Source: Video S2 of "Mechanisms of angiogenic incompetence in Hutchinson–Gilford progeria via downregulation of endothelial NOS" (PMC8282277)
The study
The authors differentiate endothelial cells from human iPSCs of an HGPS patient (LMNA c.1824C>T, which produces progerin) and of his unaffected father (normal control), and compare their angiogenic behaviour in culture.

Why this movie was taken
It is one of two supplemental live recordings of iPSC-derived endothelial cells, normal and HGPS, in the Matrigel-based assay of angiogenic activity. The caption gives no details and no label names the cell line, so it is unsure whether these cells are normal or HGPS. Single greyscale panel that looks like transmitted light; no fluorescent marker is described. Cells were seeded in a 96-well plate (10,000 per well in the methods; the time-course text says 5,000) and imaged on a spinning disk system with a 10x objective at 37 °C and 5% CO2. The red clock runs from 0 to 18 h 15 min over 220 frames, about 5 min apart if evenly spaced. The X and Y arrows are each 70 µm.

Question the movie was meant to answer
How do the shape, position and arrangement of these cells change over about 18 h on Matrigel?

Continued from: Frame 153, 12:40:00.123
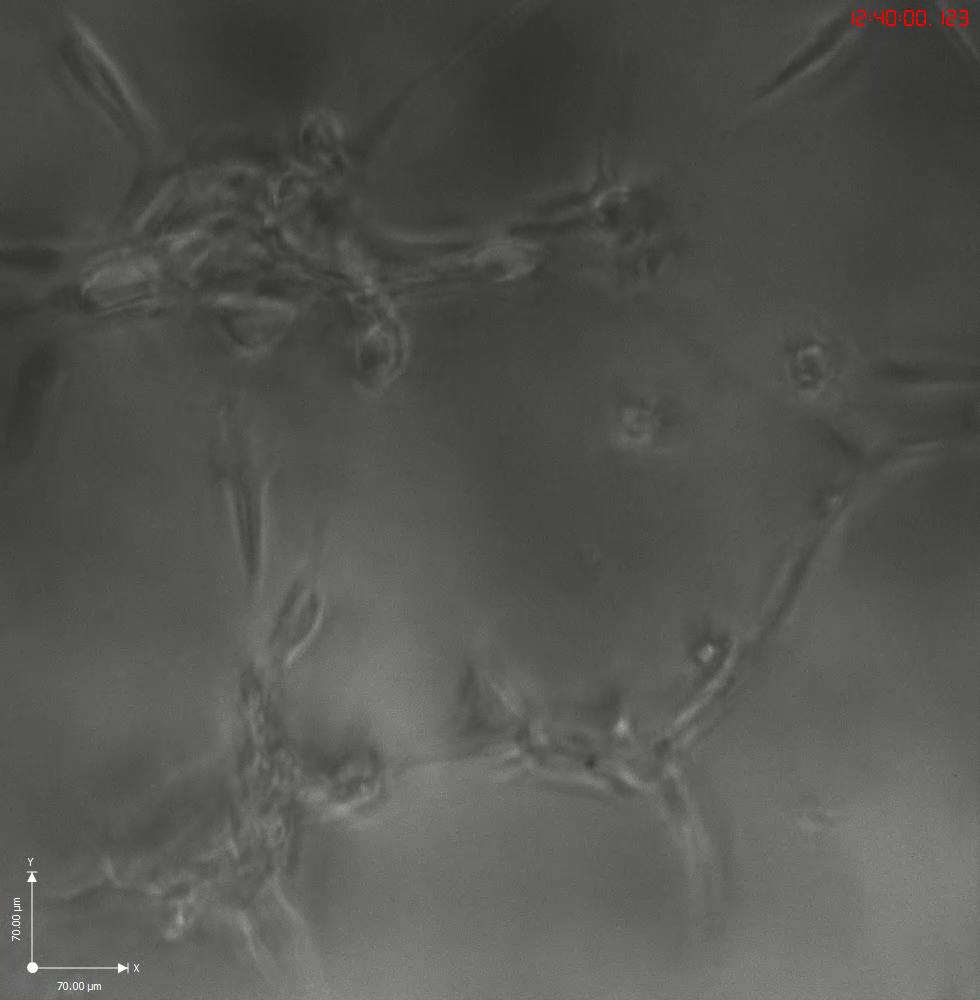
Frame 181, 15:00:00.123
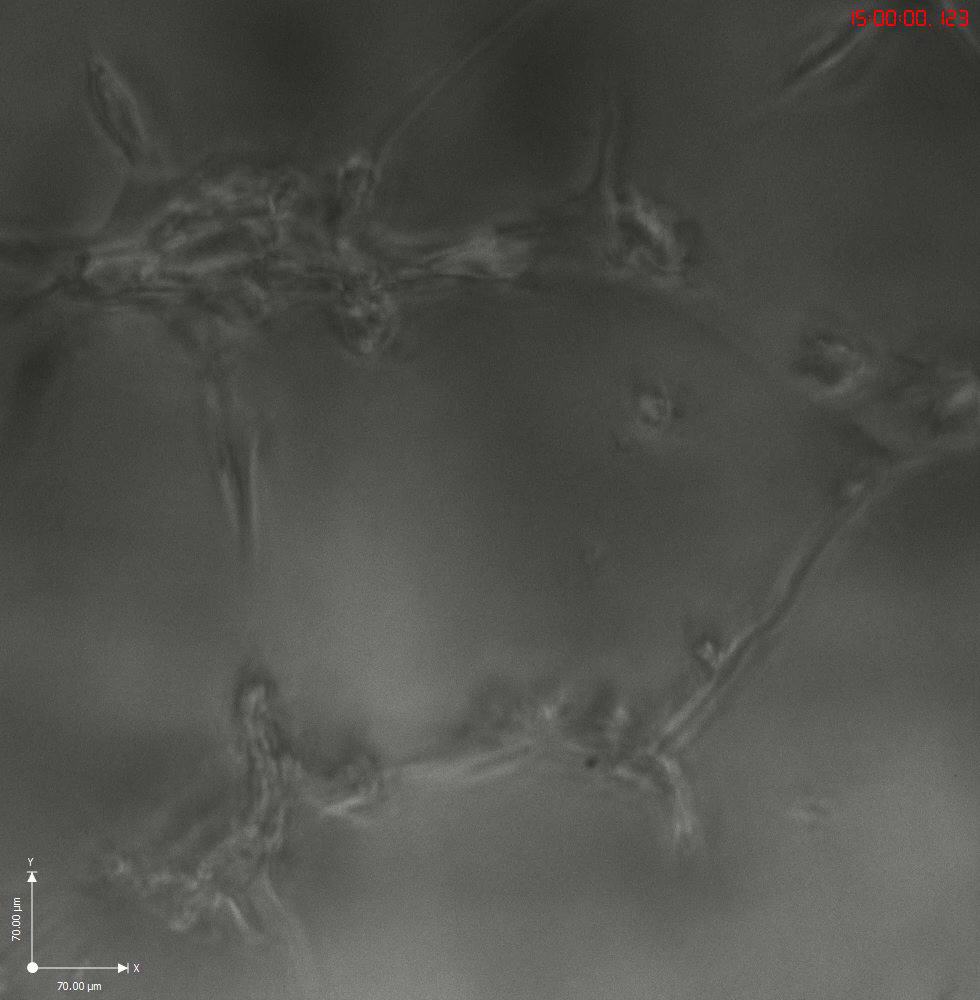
The endothelial cells keep trading weak links for stronger ones. The lower cord, which I had flagged as the next weak point, is instead reinforced: the triangular cell loses its point and packs onto the cord, and a cell body elongates along the thin strand by 15:00, perhaps guided by tension or aligned matrix.

On the left, the two halves of the failed cord go opposite ways. The lower spindle slides down into the lower-left cluster, trailing a long process toward the column until about 14:25 and withdrawing it by 14:35. The upper spindle extends upward and is joined to the upper-left group by about 14:00, hanging from it as a tapered strand. Each has probably settled for its nearest firm anchorage, so the gap stays open.

Across the failed upper bridge, the cluster sends out a process along the faint strand from about 13:15. The round cell at the right node spreads and extends a short process of its own, so it was still viable, and the two tips touch at about 14:35. The contact is brief: both have withdrawn by 14:45, and the cluster compacts while the faint strand remains. The cluster's strand running the other way becomes clearer, so outward pull may oppose closure.

The branch below the lower-right node shortens late to a blunt stump, suggesting lost anchorage. The isolated interior cell stays round.

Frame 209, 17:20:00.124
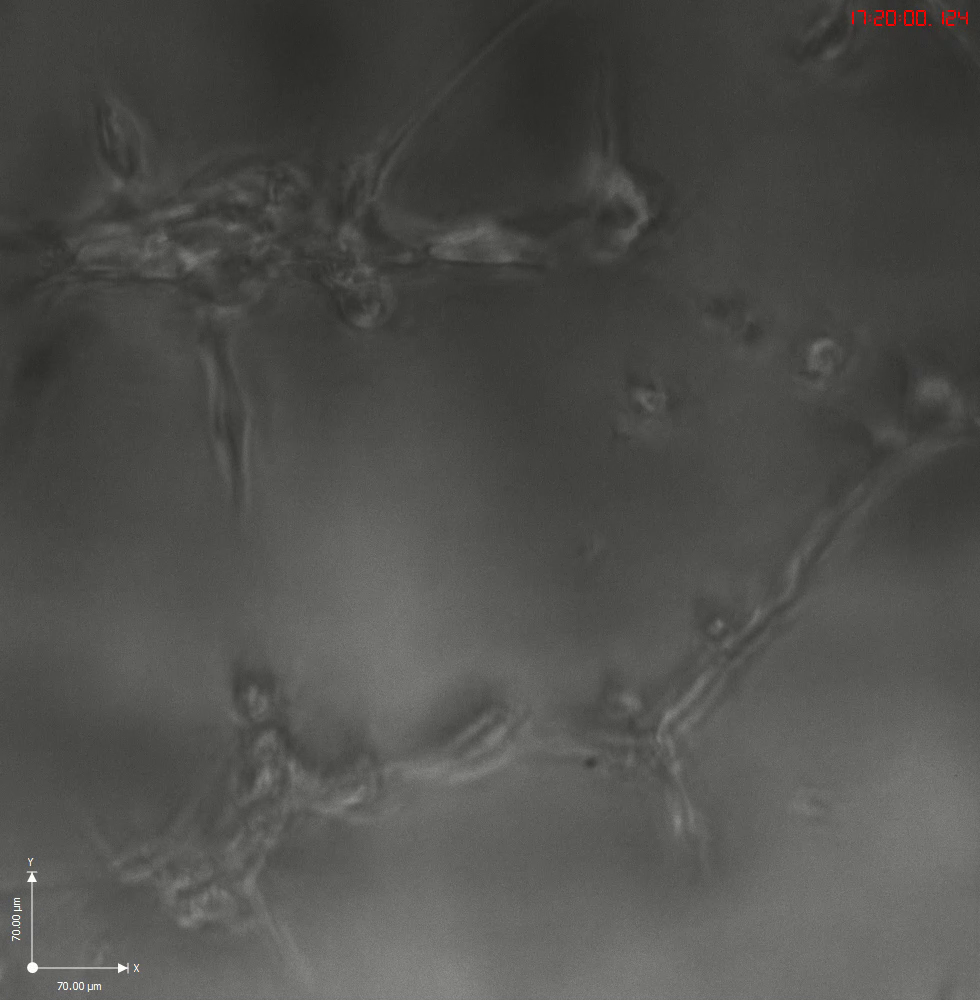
The endothelial network is now losing its weaker spans as cells retract toward stronger attachments. The faint strand across the upper gap persists until about 16:15. Within the next five minutes two small dark bodies appear on its line beside the cluster, and by 16:25 the strand is gone, so it probably snapped as the cluster shed fragments or small cells. The cluster draws back and compacts, while the cell on the right-hand side rounds up apart from its node, so its spreading was reversible. Recoil after lost anchorage fits, but a dying cell could also let go.

The upper group shifts roughly 7–15 µm outward, and the cell at its base stretches along the strand leading away from the mesh, consistent with stronger outside pull. The spindle hanging from the upper-left group is carried with it: its body moves about 20–25 µm outward, widening the left gap.

The lower cord's reinforcement was only partial: its middle cells round up together around 16:40 to 16:50 and then form a spindle on the lower-left side, leaving a thin strand to the lower-right node. The multicellular right-hand cord holds.

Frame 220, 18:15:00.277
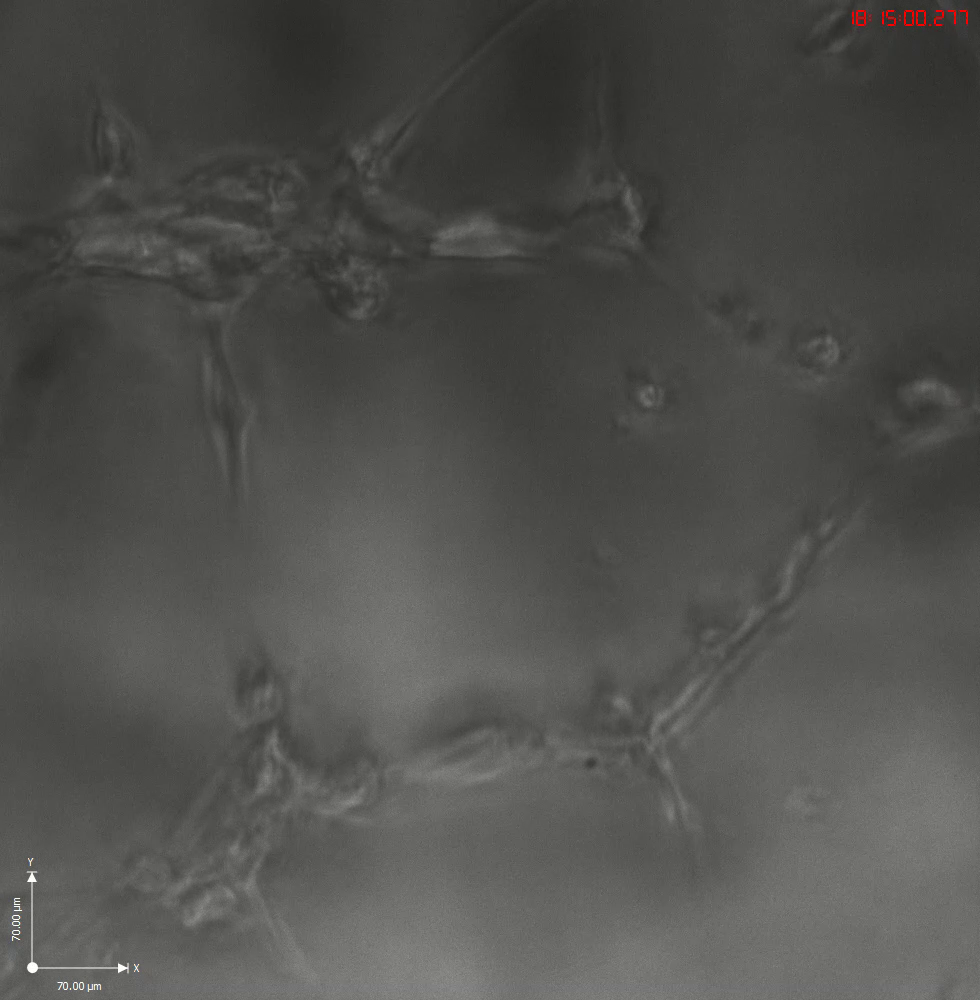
The endothelial network loses its strongest-looking span while restoring a weaker one. The right-hand cord, which held through earlier rearrangements, is still joined to its upper node at 17:45 but has parted by 17:50. The break lies near the node rather than mid-cord, and the two sides draw apart by tens of micrometres, as expected if tension exceeded adhesion at that end. Having several cells therefore did not protect this cord. By 18:15 its free end carries a fine tip aimed back at the node, so it probably still protrudes, but the gap remains.

Meanwhile the spindle on the lower cord stretches toward the lower-right node, mostly by 17:40, turning the thin strand into a cell-lined link. The end cell of the upper group shows a faint process toward the small bodies in the upper gap, perhaps another attempt at bridging.

At 18 h the mesh is open on three sides, with dense nodes and only the lower cord continuous. These cells can still assemble and repair links, but few last. Without a cell-line label or a comparison at matched cell density, this cannot be attributed to progerin.

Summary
Endothelial cells on Matrigel build a network by adhering, extending processes and pulling on neighbours and gel. Integrins, actomyosin and VE-cadherin are known to drive this in similar assays, but none is labelled here. At 0:00 most cells are round and scattered. By 2:20 many have become spindles, with one process spanning about 80 µm to a neighbour, and by 4:40 cords nearly enclose a cell-free mesh. Remodelling then dominates. The upper bridge, which had already let go briefly near 4:05, breaks by 6:00; its cells come into close apposition along a new line by about 8:00, and the bridge fails again by 10:10. The left cord comes apart in steps between about 9:00 and 9:45. From 10:20 to 15:00 cells pack into dense nodes while the right-hand cord straightens, and the upper gap is bridged only momentarily at about 14:35. A faint strand across that gap is gone by 16:25, and the right-hand cord parts from its upper node between 17:45 and 17:50. At 18:15 only the lower cord, re-lined by an elongated cell, looks continuous. Tension exceeding anchorage probably explains most losses.

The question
The cells change from round and dispersed (0:00) to elongated and aligned in cords (2:20 to 7:00), then to compact clusters around a large open space (15:00, 18:15). Their positions shift by tens of micrometres, first inward and later often outward toward nodes. The arrangement peaks as a nearly closed mesh around 4:40 to 5:10, but never becomes a stable closed network. The movie answers the descriptive question clearly for this field. It answers only partly why the arrangement changes, because force, junctions and viability are not measured. It cannot show whether progerin matters. The companion recording (Video S1) does keep closed meshes to its end at 16 h, but neither movie names its cell line, and its field starts with at least about 120 cells against roughly 55–60 here. Seeding density alone can decide whether Matrigel cultures form networks or isolated clusters (PMC6834294). Lumens are not resolved, so these are cords, not proven tubes.

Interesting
First, even the multicellular right-hand cord detaches near its node (17:50), and the left junction thins before separating (9:00 to 9:45). Several losses, such as those at 6:00 and 10:10, complete within one five-minute interval. Cord ends may concentrate stress; in similar cultures contractile forces tear the cell-Matrigel composite and narrow clusters break and retract (PMC6834294). I am confident of the separations, but only moderately of the mechanism. Live VE-cadherin and actin reporters, beads in the gel and mild myosin inhibition could distinguish junction failure, matrix failure and migration.

Second, some cells round up and recover: one beside the left cord is round from about 11:20 to 11:35 and elongated by 11:45. The isolated interior cell instead stays round to 18:15. Rounding may report lost anchorage, not always death. I am fairly sure of the reversibility, less of the cause. Caspase and membrane-integrity dyes with an adhesion reporter would test this.

Third, cells repeatedly aim processes across the same gaps. At the upper one, processes from 11:05 and 13:15 follow a faint strand left along the old bridge, and the second briefly makes contact. They may follow strained or aligned matrix, a remnant process, or soluble cues. Endothelial cells on deformable fibrous matrices do extend toward one another through force-aligned fibres (PMC10797481), but Matrigel differs. This is tentative; imaging gel strain while blocking VEGF signalling or stiffening the gel could separate these.

